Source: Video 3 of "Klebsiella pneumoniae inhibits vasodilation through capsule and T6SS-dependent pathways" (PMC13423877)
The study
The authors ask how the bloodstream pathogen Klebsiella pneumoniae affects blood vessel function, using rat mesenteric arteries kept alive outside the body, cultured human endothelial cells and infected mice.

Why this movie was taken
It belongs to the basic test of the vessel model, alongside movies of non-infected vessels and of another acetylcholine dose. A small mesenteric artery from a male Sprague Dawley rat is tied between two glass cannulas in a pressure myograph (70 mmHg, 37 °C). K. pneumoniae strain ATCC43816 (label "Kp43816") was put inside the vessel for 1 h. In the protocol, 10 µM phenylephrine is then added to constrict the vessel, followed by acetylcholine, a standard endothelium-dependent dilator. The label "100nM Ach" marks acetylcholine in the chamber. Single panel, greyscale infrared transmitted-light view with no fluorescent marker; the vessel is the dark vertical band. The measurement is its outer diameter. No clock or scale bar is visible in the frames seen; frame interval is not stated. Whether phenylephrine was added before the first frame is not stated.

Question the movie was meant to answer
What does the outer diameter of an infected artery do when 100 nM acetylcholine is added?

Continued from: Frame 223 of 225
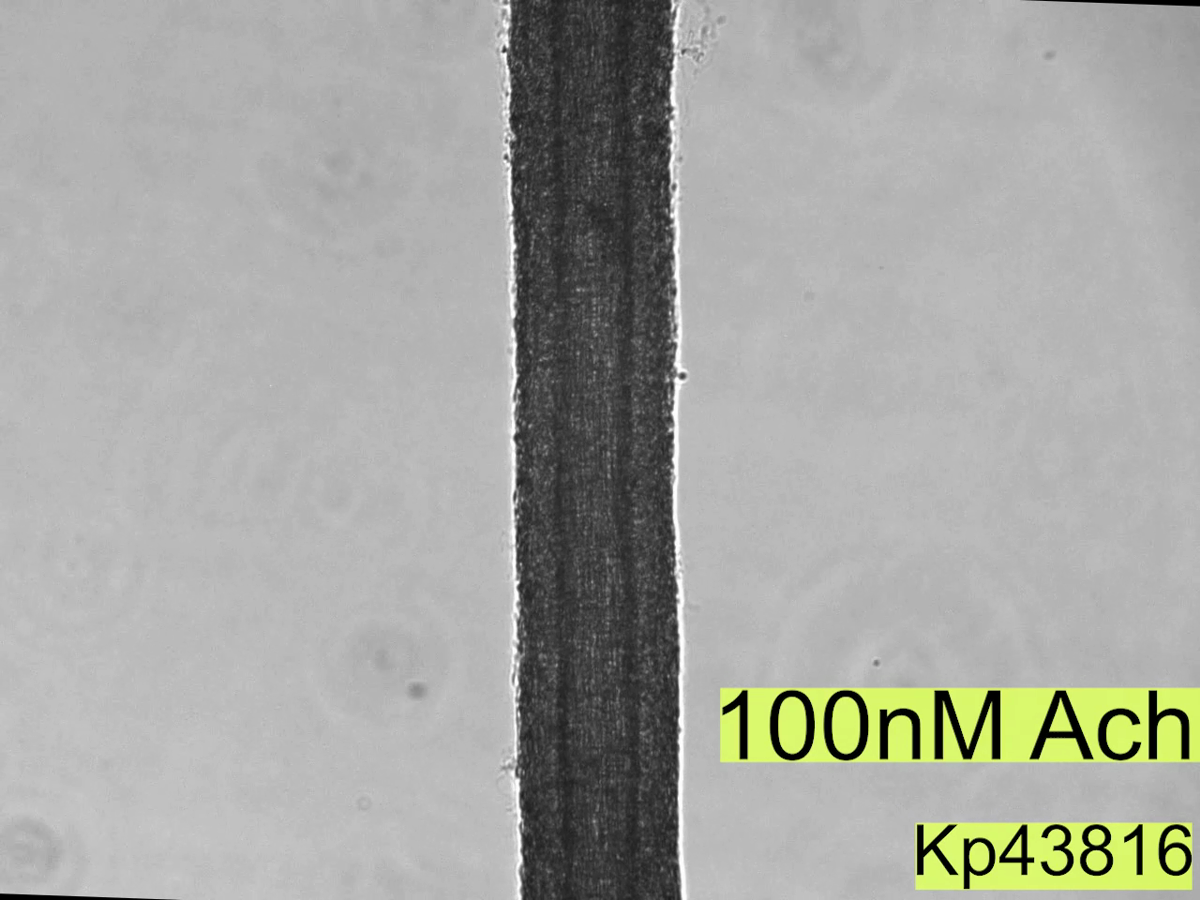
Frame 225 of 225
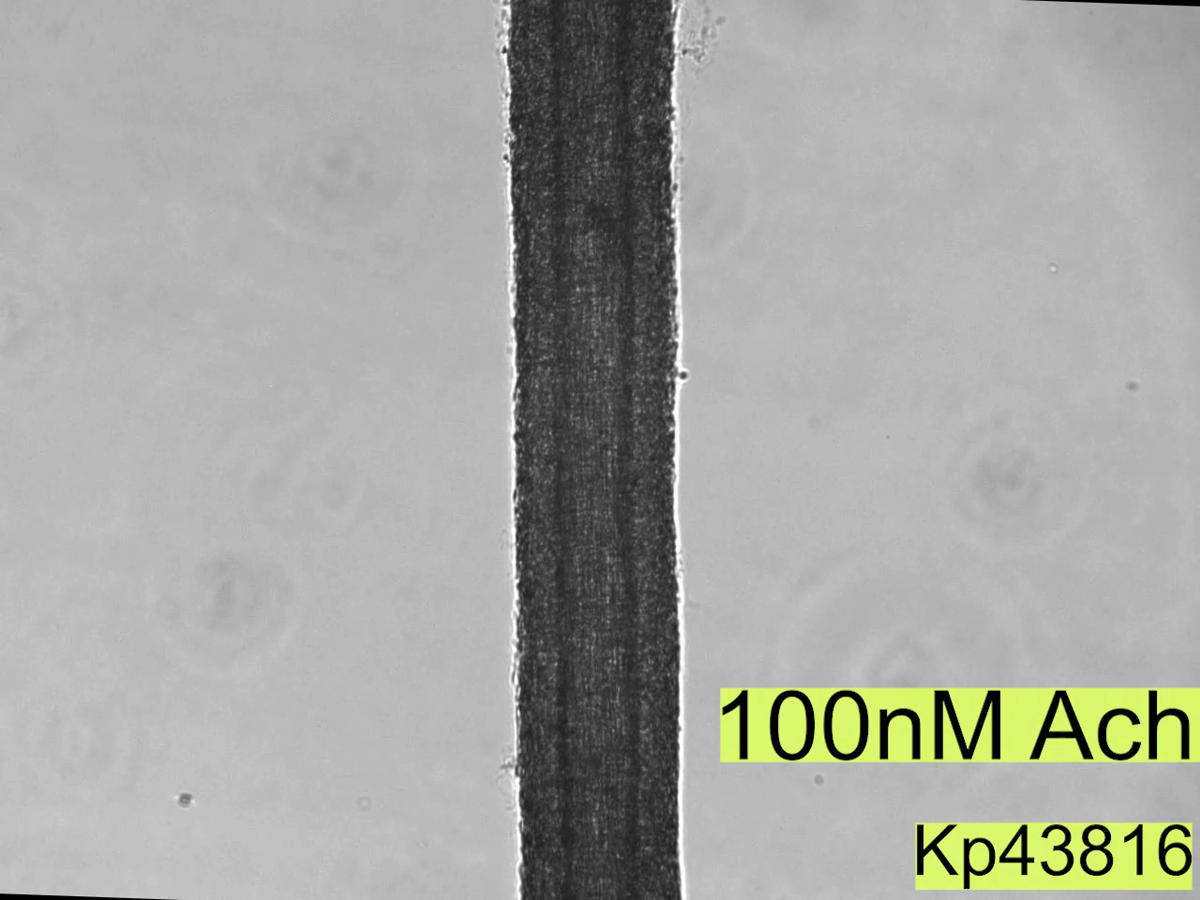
The infected artery did not clearly change over these last two frames. Its smooth muscle still holds both outer walls and the narrow lumen in place, with a change of about half a percent that is no larger than its slow waves. The recording closes about 142 frames after acetylcholine was first marked with no dilation of the artery as a whole. The adventitial speck stays level too, so the segment is not slipping.

Particles in the bath move by up to about one vessel width per frame. Such movement supports mixing outside the vessel and makes a purely stagnant bath an unlikely cause of the silence, though the drug's arrival at the endothelium remains unseen.

The sustained tone still fits weak endothelial nitric oxide or hyperpolarisation after luminal Klebsiella, but this movie alone cannot exclude muscle unable to relax or mounting damage. Too low a dose is less likely, since the study's non-infected vessel dilated strongly to the same one.

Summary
A resistance artery sets its calibre by balancing smooth muscle contraction against internal pressure. Acetylcholine normally shifts that balance indirectly: the endothelium releases nitric oxide and passes hyperpolarisation to the muscle, which relaxes and lets pressure widen the vessel.

At frame 1 the infected artery already looked constricted, probably by phenylephrine, and its muscle was cycling: outer diameter swung by 2–2.5% about every four frames, with the lumen breathing in step. This vasomotion weakened and slowed before acetylcholine, to about 1% every eleven frames by frame 80, while the average diameter fell by about 1%. The acetylcholine label appeared at frame 83. Afterwards the muscle kept its tone. Most of the segment narrowed by about another 1% by the end, with one brief further narrowing of 1–2% around frames 136 to 143 that reversed by frame 147. The end that was narrowest widened by about 4%, mostly between frames 130 and 175, and the segment shifted slightly along its length. Frame interval is unknown, so none of this can be given in seconds.

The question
The infected artery did not dilate to 100 nM acetylcholine: averaged along the segment, outer diameter was essentially the same just before the label and at the end. In the study's non-infected vessel, the same dose began to widen the artery five or six frames after the label and increased its diameter by about two thirds before it reconstricted. For this vessel, the movie answers the question clearly.

It answers the cause only partly. Another infected artery in the study dilated strongly, though transiently, to 1 µM acetylcholine, so infection does not necessarily leave the muscle unable to relax. In the study's calcium movie, the infected vessel's calcium signal to 100 nM rose at least as much as the control's. Together these favour a fault after the endothelial calcium rise, in nitric oxide or hyperpolarisation, that leaves the vessel less sensitive. These are different vessels, however. An endothelium-independent nitric oxide donor on the same artery and replicate vessels are needed to exclude muscle failure and mounting damage here.

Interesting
First, vasomotion fades before acetylcholine arrives, whereas the non-infected vessel cycled by about 5% right up to its dilation and again as it reconstricted. In rat mesenteric arteries, phenylephrine vasomotion is lost when nitric oxide synthesis is blocked (PMC7418934), so the fading may report a failing nitric oxide supply in the infected lining. A change in phenylephrine tone could do the same. The fading is certain, its cause is not; recording vasomotion in infected vessels with a nitric oxide donor or synthase inhibitor would test it.

Second, the brief narrowing around frame 140 comes with slight lengthening of the segment, the coupling also seen during vasomotion. A single slow contraction is likely, but a small pull on the mounted vessel is possible. Calcium imaging of the muscle with force or pressure records would separate these.

Third, one end widens slowly by about 4%, and its lumen opens too, while the middle does not. Slight local relaxation or movement in the mount could explain it; tracking wall landmarks with local diameter in several vessels would tell.

